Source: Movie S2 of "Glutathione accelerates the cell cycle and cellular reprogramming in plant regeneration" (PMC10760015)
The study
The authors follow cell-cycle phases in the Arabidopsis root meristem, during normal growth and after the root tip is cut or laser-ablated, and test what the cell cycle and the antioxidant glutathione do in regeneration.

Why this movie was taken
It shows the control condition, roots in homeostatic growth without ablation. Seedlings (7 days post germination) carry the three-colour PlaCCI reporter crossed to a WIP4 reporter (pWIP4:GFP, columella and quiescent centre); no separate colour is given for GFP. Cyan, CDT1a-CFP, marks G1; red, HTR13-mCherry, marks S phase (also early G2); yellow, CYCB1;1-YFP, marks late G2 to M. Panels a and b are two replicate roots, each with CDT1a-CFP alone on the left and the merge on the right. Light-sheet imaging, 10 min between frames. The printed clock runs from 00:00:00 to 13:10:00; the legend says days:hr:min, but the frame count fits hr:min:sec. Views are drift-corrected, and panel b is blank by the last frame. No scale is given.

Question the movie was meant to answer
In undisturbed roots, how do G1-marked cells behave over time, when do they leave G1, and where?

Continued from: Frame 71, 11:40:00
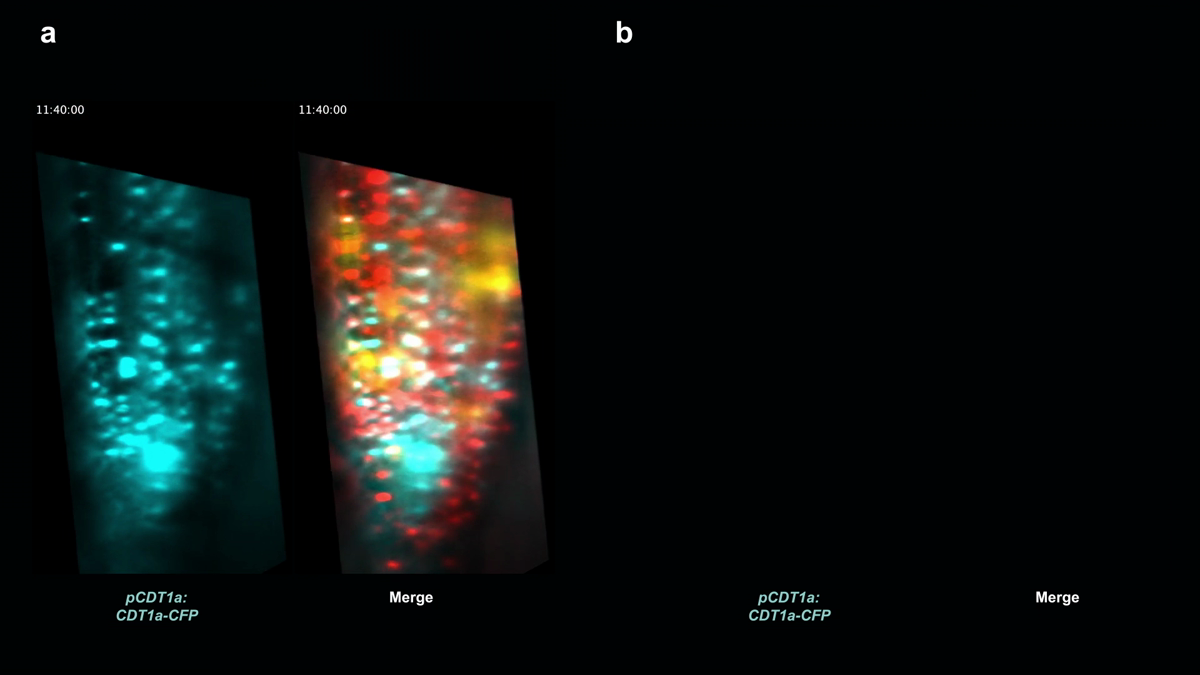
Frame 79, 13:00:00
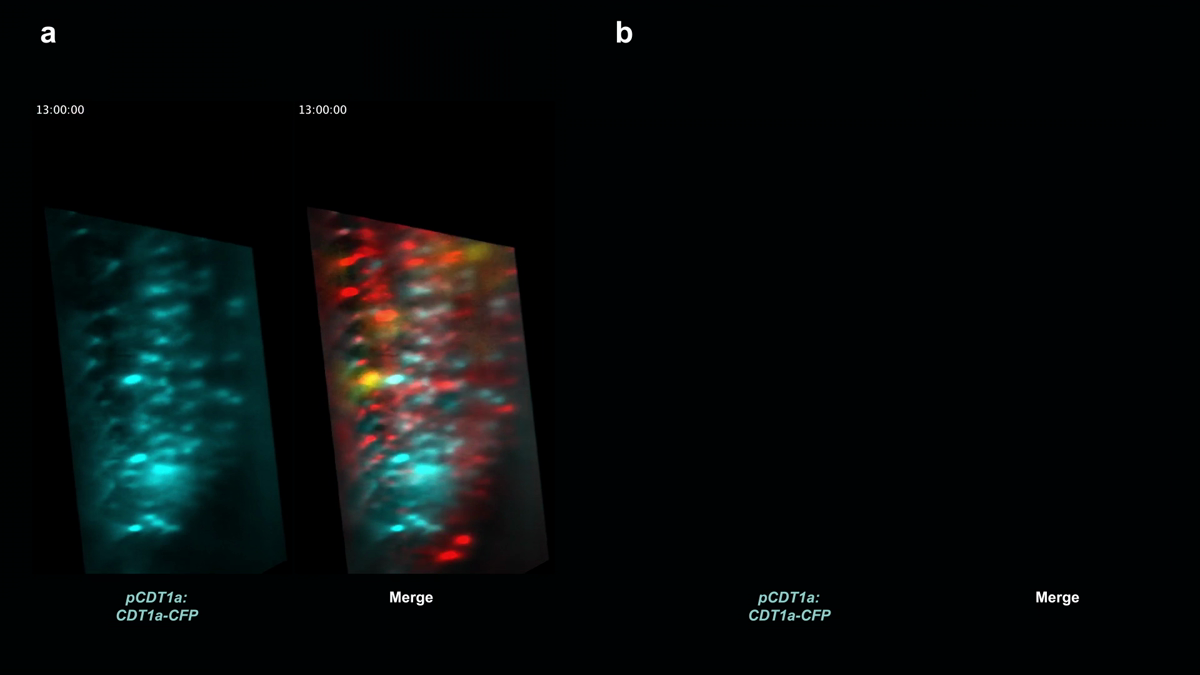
In root a, one cell probably reaches mitosis and a second may do so while their neighbours stay put. A small site on the flank opposite the basal cluster, near the QC level, gains CYCB1;1 gradually from about 11:40, is brightest at 12:20–12:30 and has lost it by 12:40, while the basal cluster stays strong. This fits late G2 followed by mitotic destruction, although the tissue is already dimming slightly. An inner-file cell shootward of the basal cluster is strongest at 12:20–12:40 and mostly back to HTR13 signal by 13:00. Its exit is less secure, because the imaged plane changes from about 12:50: QC-region and flank signals dim together and different cap nuclei appear.

The basal cluster keeps CYCB1;1 throughout, shrinking to one bright spot, so some of its cells may have divided. The adjacent large CDT1a nucleus persists. If it is the same cell, its G1 is now at least 220 min; its cleaner CDT1a signal once that glow shrinks supports neighbour glow over S entry.

The shootward CYCB1;1 patch lasts until 12:10, then leaves the field, so its end is unseen.

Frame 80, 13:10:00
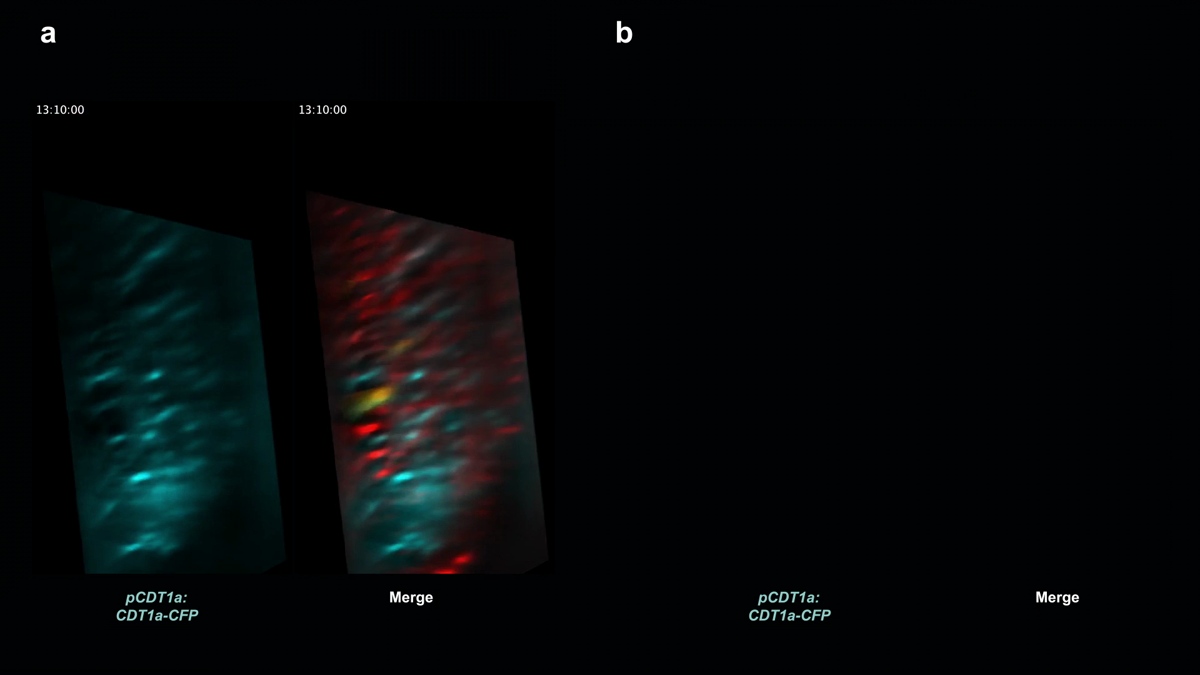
No cell-cycle transition can be read from this last step: in root a, nuclei throughout the meristem and cap smear along the same slant and dim together, which means the root moved or left focus during acquisition. The large CDT1a nucleus beside the basal CYCB1;1 cluster can no longer be identified, so its G1 is at least about 220 min, with its end unseen. CYCB1;1 persists at that flank, so some cells there are probably still in late G2. The HTR13 nuclei now prominent just tipward, with CDT1a nuclei among them, are more likely a newly imaged plane than sudden S entry.

Over the whole movie, undisturbed cells leave G1 individually or in small local groups, at scattered sites in the flanks and outer files. The best-followed G1 cells kept CDT1a for roughly four to six hours, then lost it within 10–30 min. Those durations are mostly minimums. In root b, HTR13 later rose where a large G1 nucleus had lost CDT1a, which supports S entry there; elsewhere S entry remains inferred.

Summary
The root meristem keeps growing because cells descended from the stem cells around the quiescent centre divide repeatedly within files. CDT1a licenses replication origins in G1 and is removed around S onset; CYCB1;1 builds up in late G2 and is destroyed in mitosis. Throughout, G1, S and late-G2 cells lay intermingled, often touching, so each cell or small group kept its own schedule. Root b's large CDT1a nucleus persisted from 00:00 to 04:10 and was gone by 04:30; HTR13 then rose at its position from about 05:10 to a high level by 08:10. A far-shootward flank group in root b, CDT1a-positive from about 01:20, lost it between 07:40 and 08:10. In root a, stack nuclei faded one by one around 08:30–10:00, and another lost CDT1a between 10:40 and 10:50. CYCB1;1 often rose over an hour or more and cleared within 10–20 min, as in root b by 02:30 and root a by 05:10, 07:00 and 11:10. Daughters were never identified. Root b's record ended at 09:50, and root a was unreadable at single-cell level by 13:10.

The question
Largely answered for G1 exit, only partly for G1 length. CDT1a nuclei stayed bright for hours, then lost the marker quickly and out of step with most neighbours. The clearest exit is root b's large flank nucleus at 04:10–04:30, after at least 250 min, with a later HTR13 gain at the same place supporting S entry. Root b's far-shootward group (over six hours) and root a's stack nucleus at 10:40–10:50 (at least five hours, if the same nucleus) are good but lack an HTR13 gain. All lay shootward of the quiescent centre, in the flanks or outer files, and no root-wide wave was seen. Such long G1 phases are plausible: transit-amplifying cells elsewhere in this meristem had a median cycle of 21.5 h [PMC6446972], longer than this movie. Root b's flank group gained and then lost CDT1a, hinting at a G1 of 6–7 h, but its nuclei overlap. WIP4-driven GFP probably masks CDT1a in the quiescent centre and columella.

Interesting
1. Neighbours sometimes changed together: root b's flank nuclei gained CDT1a in step by 01:20, the overlapping ones lost it together by 08:10, and root a's CYCB1;1 cluster cleared by 07:00. They may be recent sisters, or coupled through plasmodesmata. Confidence is low to moderate. Lineage tracing in full stacks, then blocking plasmodesmata, would separate these.

2. HTR13 appeared only about an hour after CDT1a vanished in root b's large cell and took about three more hours to become high. The histone may accumulate slowly through S, or CDT1a may be lost before S begins, or another nucleus may have moved into place. Confidence is moderate for the delay in this one cell. Tracking single nuclei in 3D with a PCNA replication marker would measure the gap.

3. Late in root a, the basal cluster stayed CYCB1;1-positive for nearly four hours, from about 09:10 to 13:00, whereas several earlier pulses cleared within about two and a half. Successive cells could explain this. So could delayed G2, perhaps from light stress, since DNA damage raises CYCB1;1 in Arabidopsis. Confidence is low. Varying light dose, and comparing *sog1* mutants, which lack the main DNA-damage regulator, would test it.

